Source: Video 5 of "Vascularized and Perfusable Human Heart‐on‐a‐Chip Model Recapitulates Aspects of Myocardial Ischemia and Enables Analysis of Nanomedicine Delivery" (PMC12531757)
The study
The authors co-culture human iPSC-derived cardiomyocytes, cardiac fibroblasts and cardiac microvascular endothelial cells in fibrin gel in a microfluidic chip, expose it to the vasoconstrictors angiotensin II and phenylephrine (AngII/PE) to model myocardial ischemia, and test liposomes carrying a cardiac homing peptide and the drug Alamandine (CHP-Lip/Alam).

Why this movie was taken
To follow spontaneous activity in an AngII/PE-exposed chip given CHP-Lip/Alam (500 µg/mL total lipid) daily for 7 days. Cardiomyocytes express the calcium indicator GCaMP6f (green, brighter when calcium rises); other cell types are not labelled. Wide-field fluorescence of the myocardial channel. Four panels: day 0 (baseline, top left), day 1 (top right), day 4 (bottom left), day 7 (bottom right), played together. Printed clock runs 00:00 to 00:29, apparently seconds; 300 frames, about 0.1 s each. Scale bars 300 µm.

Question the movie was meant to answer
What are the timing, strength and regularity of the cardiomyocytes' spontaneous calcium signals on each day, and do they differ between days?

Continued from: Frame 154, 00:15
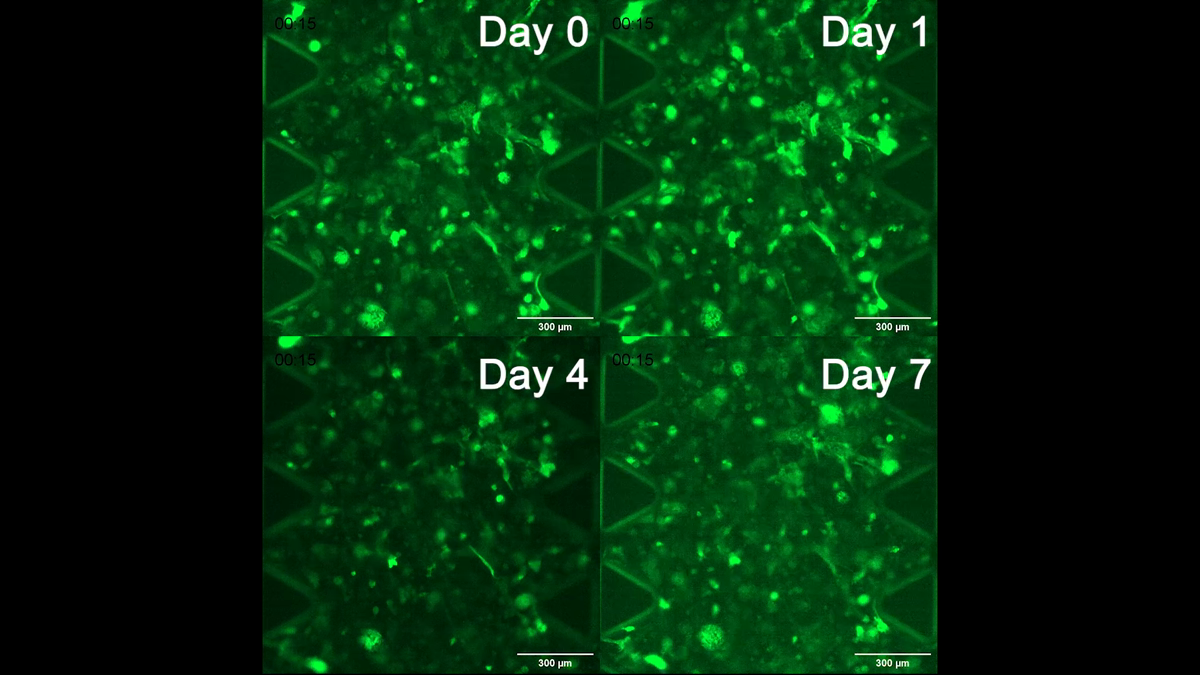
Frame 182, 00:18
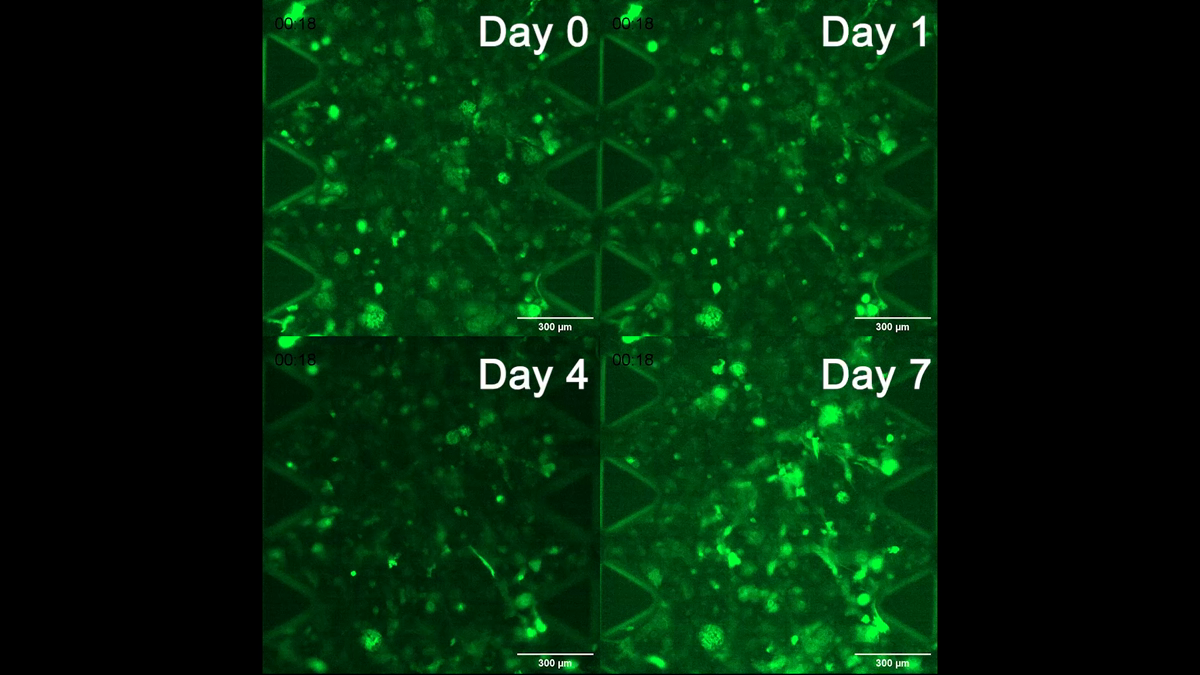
The day 7 network has fired its fourth beat, starting in the lower tissue near 17.5 s and reaching the upper right by about 18.1 s, again close to 5.5 s after the third. Lower, central and upper-right cells are already bright, while the left-hand post cells remain dim, fitting its usual route. Day 4 appears to be starting too: the elongated cell, lower-right cells and left-hand post cells brighten together, so its two early sites are now almost level. On day 0 only the left-hand group is rising, its usual start. Day 1 has reached rest, having taken about 4 s to clear its calcium.

During that decline on day 1, the lower granular cluster fires near 16.3 s, about 3 s after its previous firing, and the droplet-shaped cell near 16.6 s, about 6 s after its own. On day 0 the right half of the upper granular cluster repeats after 6.4 s. Lags of around 3 s are too long for simple gap-junction delay, and intervals this different from the network's point to self-pacing cells that are only weakly connected to it.

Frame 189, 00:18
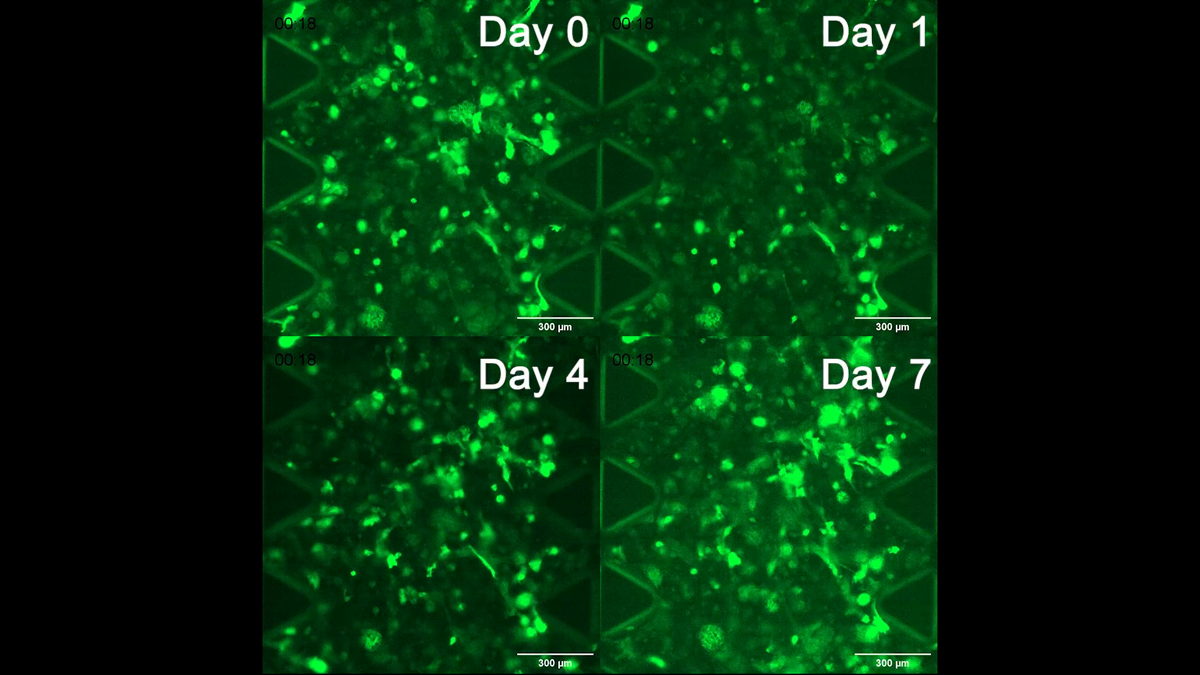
The cardiomyocyte network fires its fourth beat on days 0, 1 and 4, about 5.8 to 6 s after the third, so all four days now show four network beats and run near 10 per minute. Day 0 is the least even: its intervals have lengthened from 5.4 to 5.6 to 6.0 s. On day 0 excitation follows its usual route: the left-hand post cells lead, then the upper-left tissue, the upper-central and central clusters, and finally the elongated cell and lower-right post cells. The wave takes 0.3 to 0.4 s from the upper left to the elongated cell, about 750 µm away, or roughly 2 mm/s, in line with slow gap-junction conduction.

Day 4 recruits its centre and upper right within about 0.3 s of the lower and left-hand cells, while the upper-left tissue follows late. The same region is early on day 0, so firing order probably depends on where excitation enters rather than on fixed properties of those cells.

Day 1 is just starting, again at the elongated cell and lower-right post, a third consecutive lower-first beat. Day 7 is beginning to clear calcium from its lower tissue.

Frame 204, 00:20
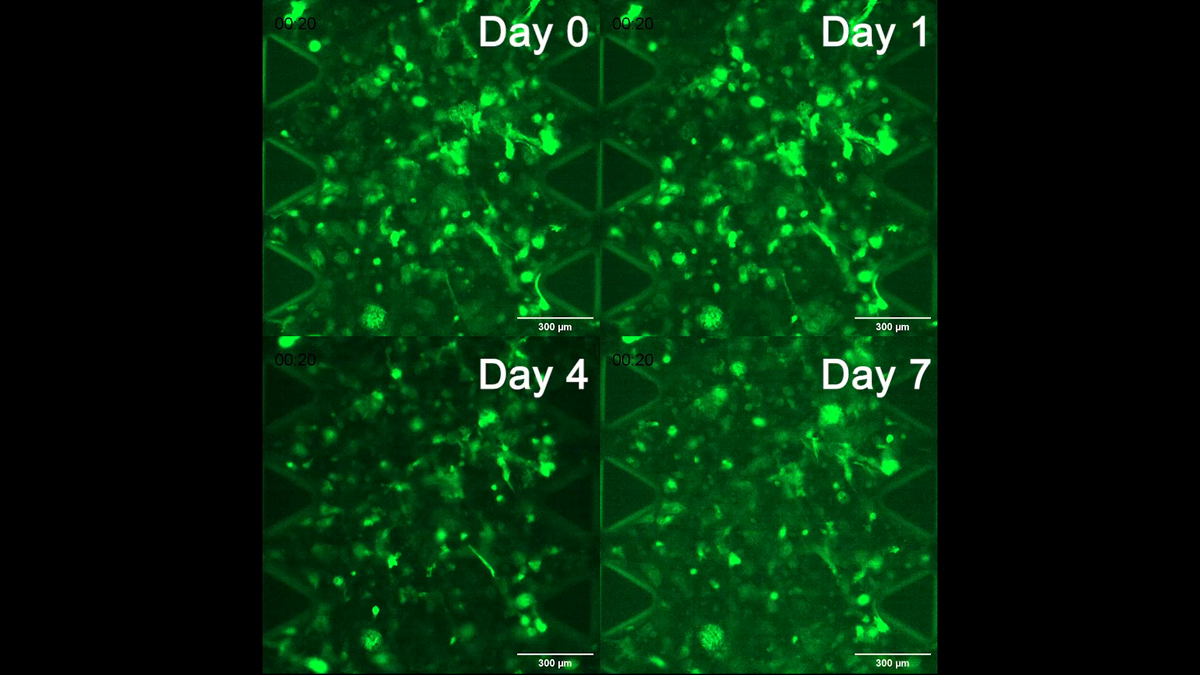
The day 1 network completes its fourth beat. From the elongated cell and lower-right post tissue, excitation reaches the central cluster near 19.1 s and the centre, upper right and upper left by about 19.3 s. The left-hand post cells are fully bright only near 19.7 s, so the former leaders are again followers. Covering some 850 µm to those cells in about 0.8 s again gives about 1 mm/s, consistent with gap-junction conduction through sparse tissue. A diffuse cluster beside the lower-right tissue joins later still, near 19.8 s, so nearness to the leading site does not guarantee early recruitment; weak coupling or a separate rhythm is probable.

Day 1 cells hold high calcium to 20.2 s while days 4 and 7 clear theirs. On day 0 the upper-left tissue fades before the late-recruited lower cells, and the rounded cell by the upper left post rises again near 19.9 s. It kept its own interval of about 5.6 s although the network waited 6.0 s for this beat, so its lag shrank to 1.1 s. That weakens the case for entrainment. On day 4 the droplet-shaped cell fires near 19.5 s as the network relaxes.

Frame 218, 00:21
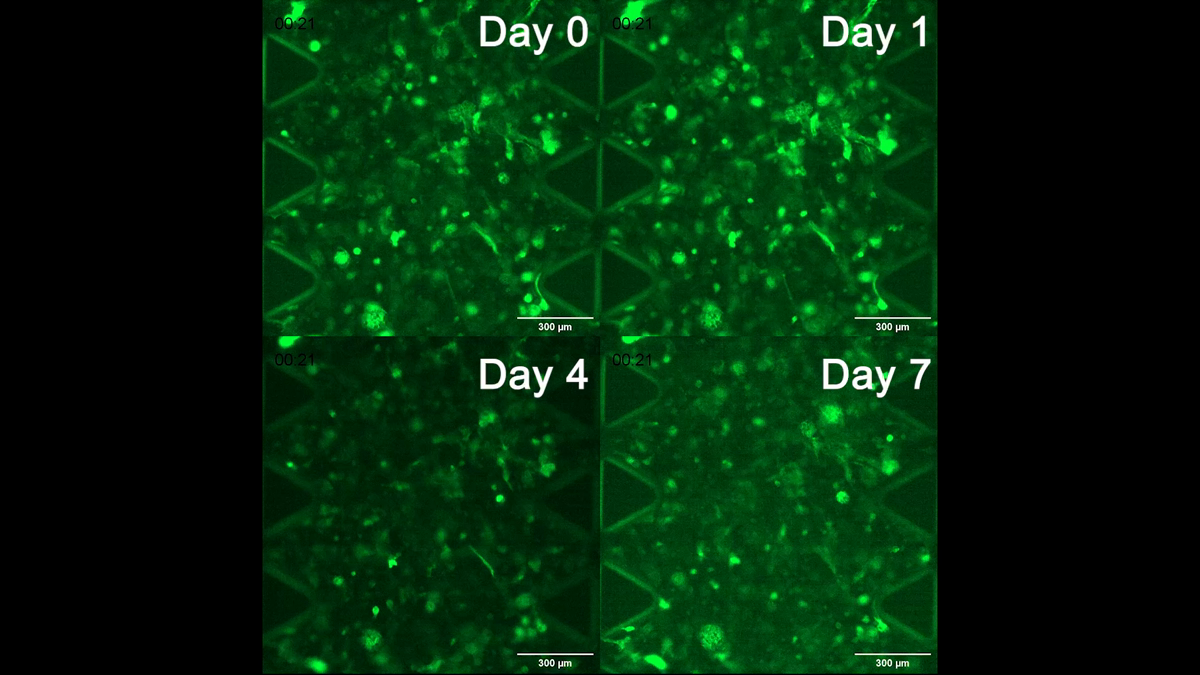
The cardiomyocyte network is clearing calcium from its fourth beat on all four days, with no fifth wave yet. Days 4 and 7 have lost most of their signal, and day 0's central tissue has faded markedly. Day 1's centre and upper right stay brighter, partly because they fired about half a second to a second later. Its clearance is also slower: the day 1 tissue takes about 1.9 s to lose half its signal, against about 1.5 s on the other days, so calcium removal or the action potential is probably longer there.

Several cells fire during this decline. On day 7 the lower-left group fires near 20.9 s, about 6.2 s after its last firing. Its lag behind the network has now grown to nearly 3 s from just over 1 s at the start, so it is not entrained but runs on its own slower rhythm. The rounded cell right of centre on day 7 follows near 21.1 s, as do a day 0 cell by the lower left post and a day 1 cell near the upper left post. None starts a spreading wave, probably because each supplies too little current through weak junctions, or its neighbours are still refractory.

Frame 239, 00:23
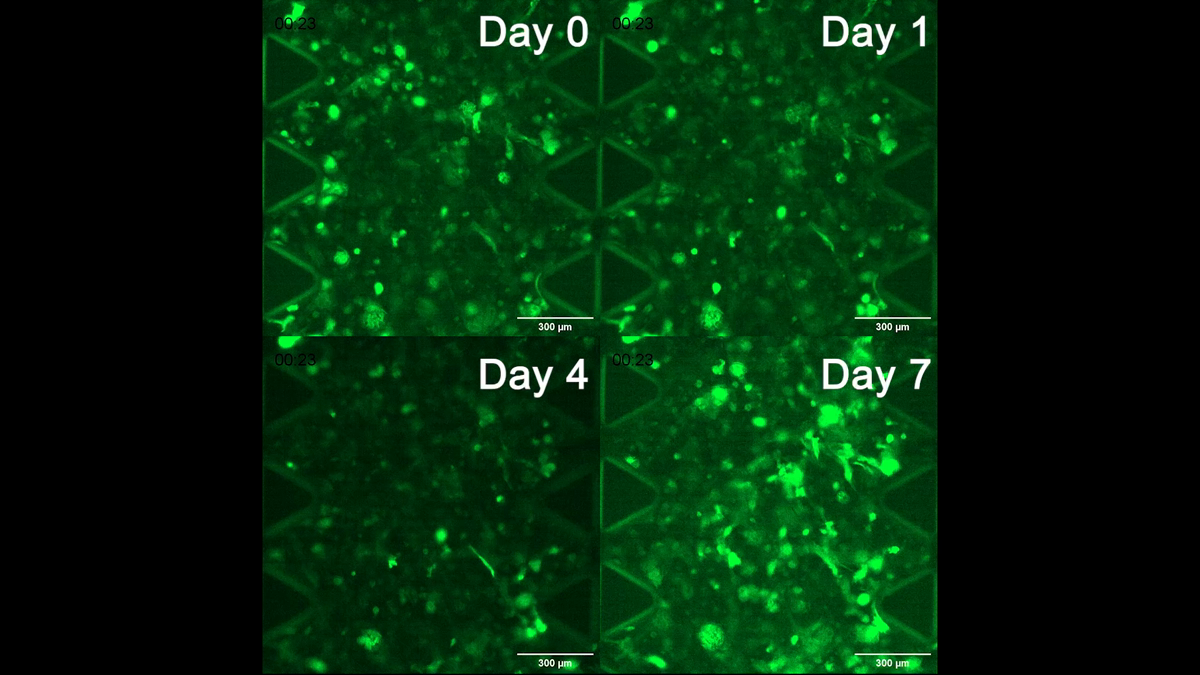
The cardiomyocyte network fires its fifth beat on days 0, 4 and 7, about 5.4 to 5.7 s after the fourth, so their rhythm stays near 10 to 11 per minute. On day 7 excitation appears by 23.4 s in the lower tissue, on both sides of the elongated cell, then climbs through the central cluster to the upper tissue within about 0.3 s. On day 0 the left-hand post cells rise first and the upper-left tissue follows, while the elongated cell still waits. Day 4 is only starting, at the elongated cell and lower-right cells, with the left-hand post cells still dim. Its left-hand group has been cycling at about 5.9 s and the lower cells at about 5.75 s, so the faster lower focus has overtaken it. Day 1 is still resting.

The central rounded cell fires before the network on each of these days, by roughly 0.5 to 1 s on days 4 and 7 but about 1.5 s on day 0. It repeats every 3.2 to 3.9 s, so it also fires between beats. So variable a lead and so short a cycle indicate a self-pacing cell rather than the trigger. Day 1's droplet-shaped cell also repeats, 6 to 7 s after its last firing.

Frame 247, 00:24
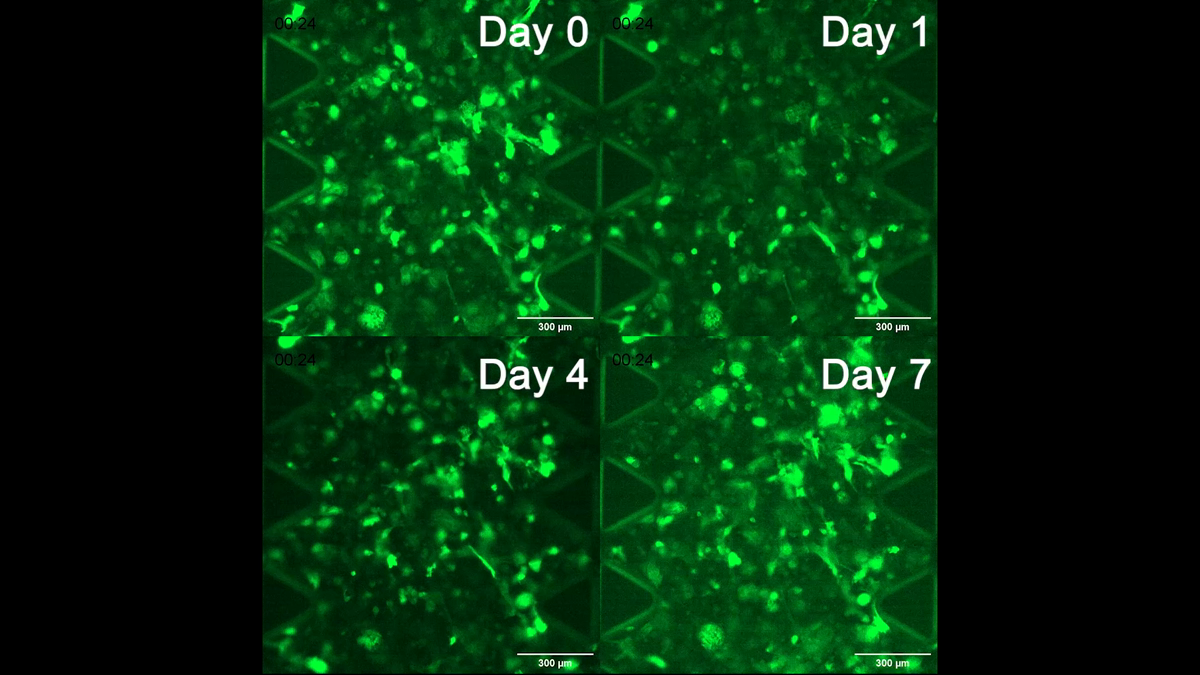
The cardiomyocyte network now fires its fifth beat on all four days, 5.4 to 5.7 s after the fourth, so rhythm is similar and fairly regular across days. Day 4 repeats its lower-first route: the elongated cell and lower-right cells lead, then the central cluster, upper right and upper left rise together within about 0.3 s near 24.2 s. Day 0 runs the other way, from the upper tissue through the central cluster to the elongated cell and lower-right post cells near 24.3 s. Day 1 is just starting in that lower tissue, a fourth consecutive lower-first beat, with its centre and upper region still dim.

A thin process in the lower tissue fires among the last on day 0 but among the first on day 1. This supports firing order following the wave's entry site. The nearby diffuse cluster does not share that order: on day 0 it fired near 23 s, before this wave, as its 6 s rhythm led one to expect, and on day 1 it is still silent. It is therefore probably weakly coupled and self-pacing on those days. On day 7 the left-hand post cells again join late, as the lower tissue begins clearing calcium.

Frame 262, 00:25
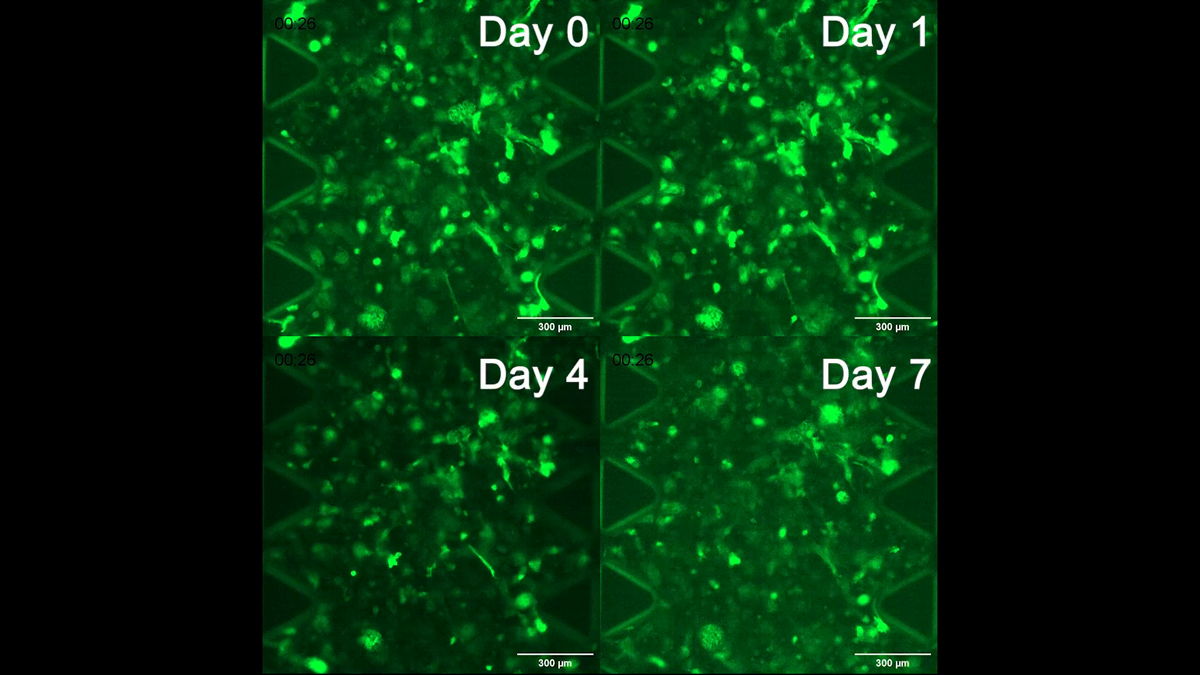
The day 1 network completes its fifth beat, about 5.7 s after its fourth, by its established lower-first route. From the elongated cell, excitation reaches the central cluster near 24.8 s and the upper tissue by about 25 s, while the left-hand post cells are fully bright only near 25.5 s. The diffuse lower-right cluster again joins late, near 25.4 s. Its lag behind the leading lower cells has shortened from about 1.4 to 1.0 s over five beats, so it may run on a slightly faster rhythm of its own rather than follow with a fixed delay. Day 1 still holds high calcium near 26 s, as expected from its later start and slower clearance, while days 4 and 7 are well into recovery and day 0's upper-left tissue has faded.

On day 0 the rounded cell by the upper left post rises near 25.4 s, again about 5.6 s after its last rise. The left half of the day 0 upper granular cluster also brightens now, about 2 s after the right half fired, and its interval is nearer 7 s, so even this small cluster holds two rhythms. Day 1's lower granular cluster rises almost with the beat, but only because its 3 s rhythm happens to coincide with it.

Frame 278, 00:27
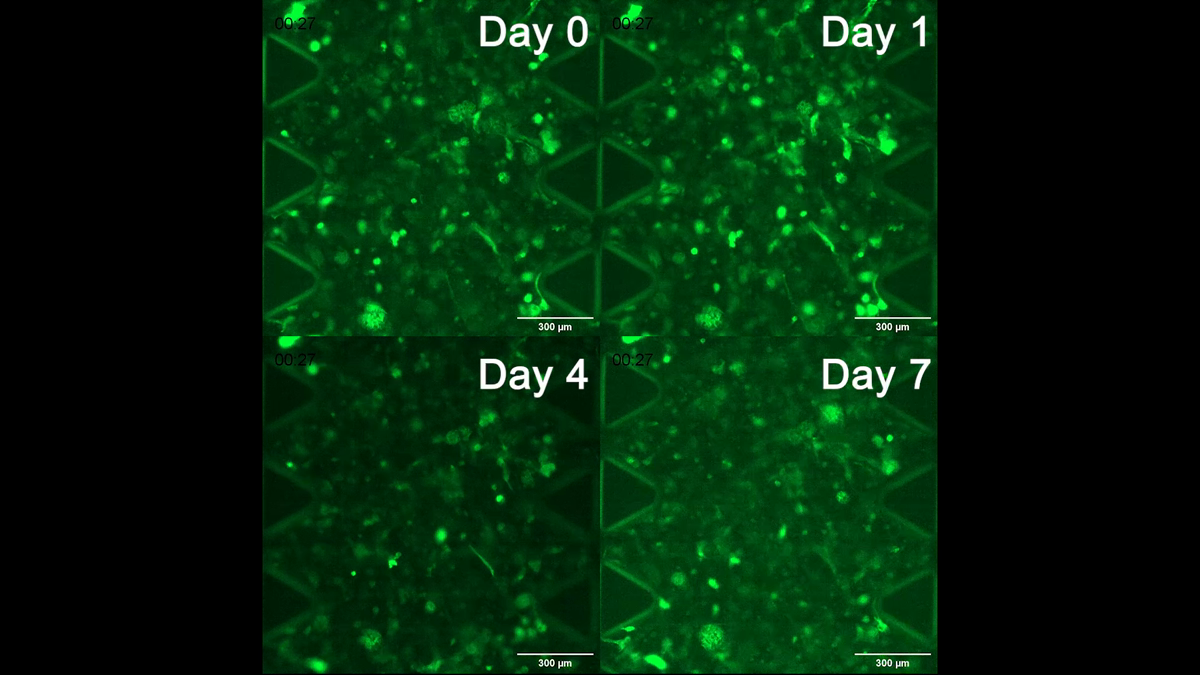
The cardiomyocyte network is clearing calcium from its fifth beat on all four days, and no sixth wave begins by about 27.5 s. Day 4 is nearly at rest, and day 7's central and upper tissue has faded. Day 1 has lost much of its signal about 2.5 s after firing, but its half-decay of about 1.7 s is still a little longer than the 1.5 s of the other days.

During this decline, the day 7 lower-left group fires again near 27.1 s, about 6.2 s after its last firing. Its lag behind the network has now reached 3.6 s after growing at every beat, so it free-runs on a slower clock instead of keeping a stable phase. The lower granular cluster rises on days 0 and 7 but not on day 1, where it fired close to the beat. Rounded cells by the lower right post brighten on days 0 and 1. On day 0, one cell beside the left-hand post also lights near 27.5 s, well before the next expected beat, without recruiting its neighbours. It has repeated about every 4 to 4.5 s since 6 s, so it is a self-pacing, weakly coupled cell, not the network's pacemaker.

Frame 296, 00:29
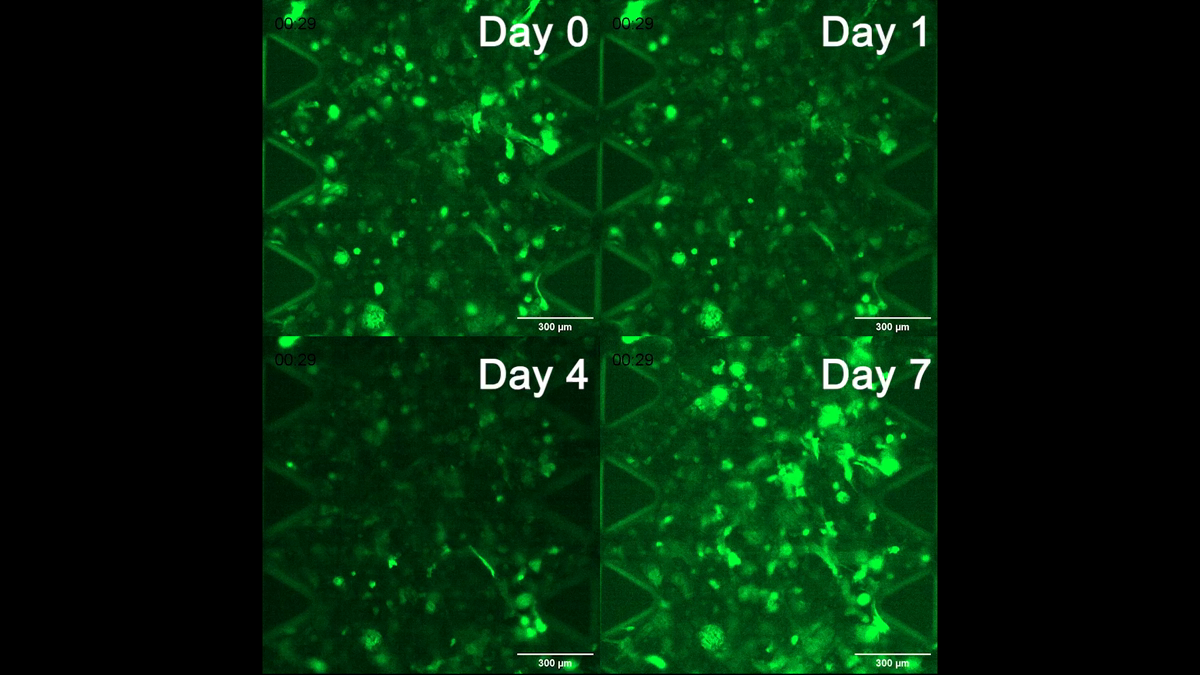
The cardiomyocyte network starts its sixth beat on days 0, 4 and 7, again roughly 5.5 s after the fifth, so pacing stays near 10 to 11 per minute. On day 7 calcium rises by about 28.9 s in the lower tissue, the elongated cell and the central cluster, then in the upper tissue within about 0.3 s. Day 0 recruits its left-hand and upper cells while the elongated cell waits. Day 4 is just starting at the elongated cell and lower-right cells. Day 1 is still resting, as its later phase predicts.

On day 4 the central rounded cell fired around 27 s and dimmed well before this beat, having led the last by only 0.5 s, which further supports self-pacing.

The main rhythm is similar across days, and steadiest on days 4 and 7, where intervals vary by only about 1%, against 5% on day 0; routes differ. Day 7 reaches the brightest signal here, but its resting tissue and cell-free posts are brightest too, and its rise above rest is little larger than on the other days. Preserved rhythm fits protection by the liposomes, but cannot show it without the untreated comparison.

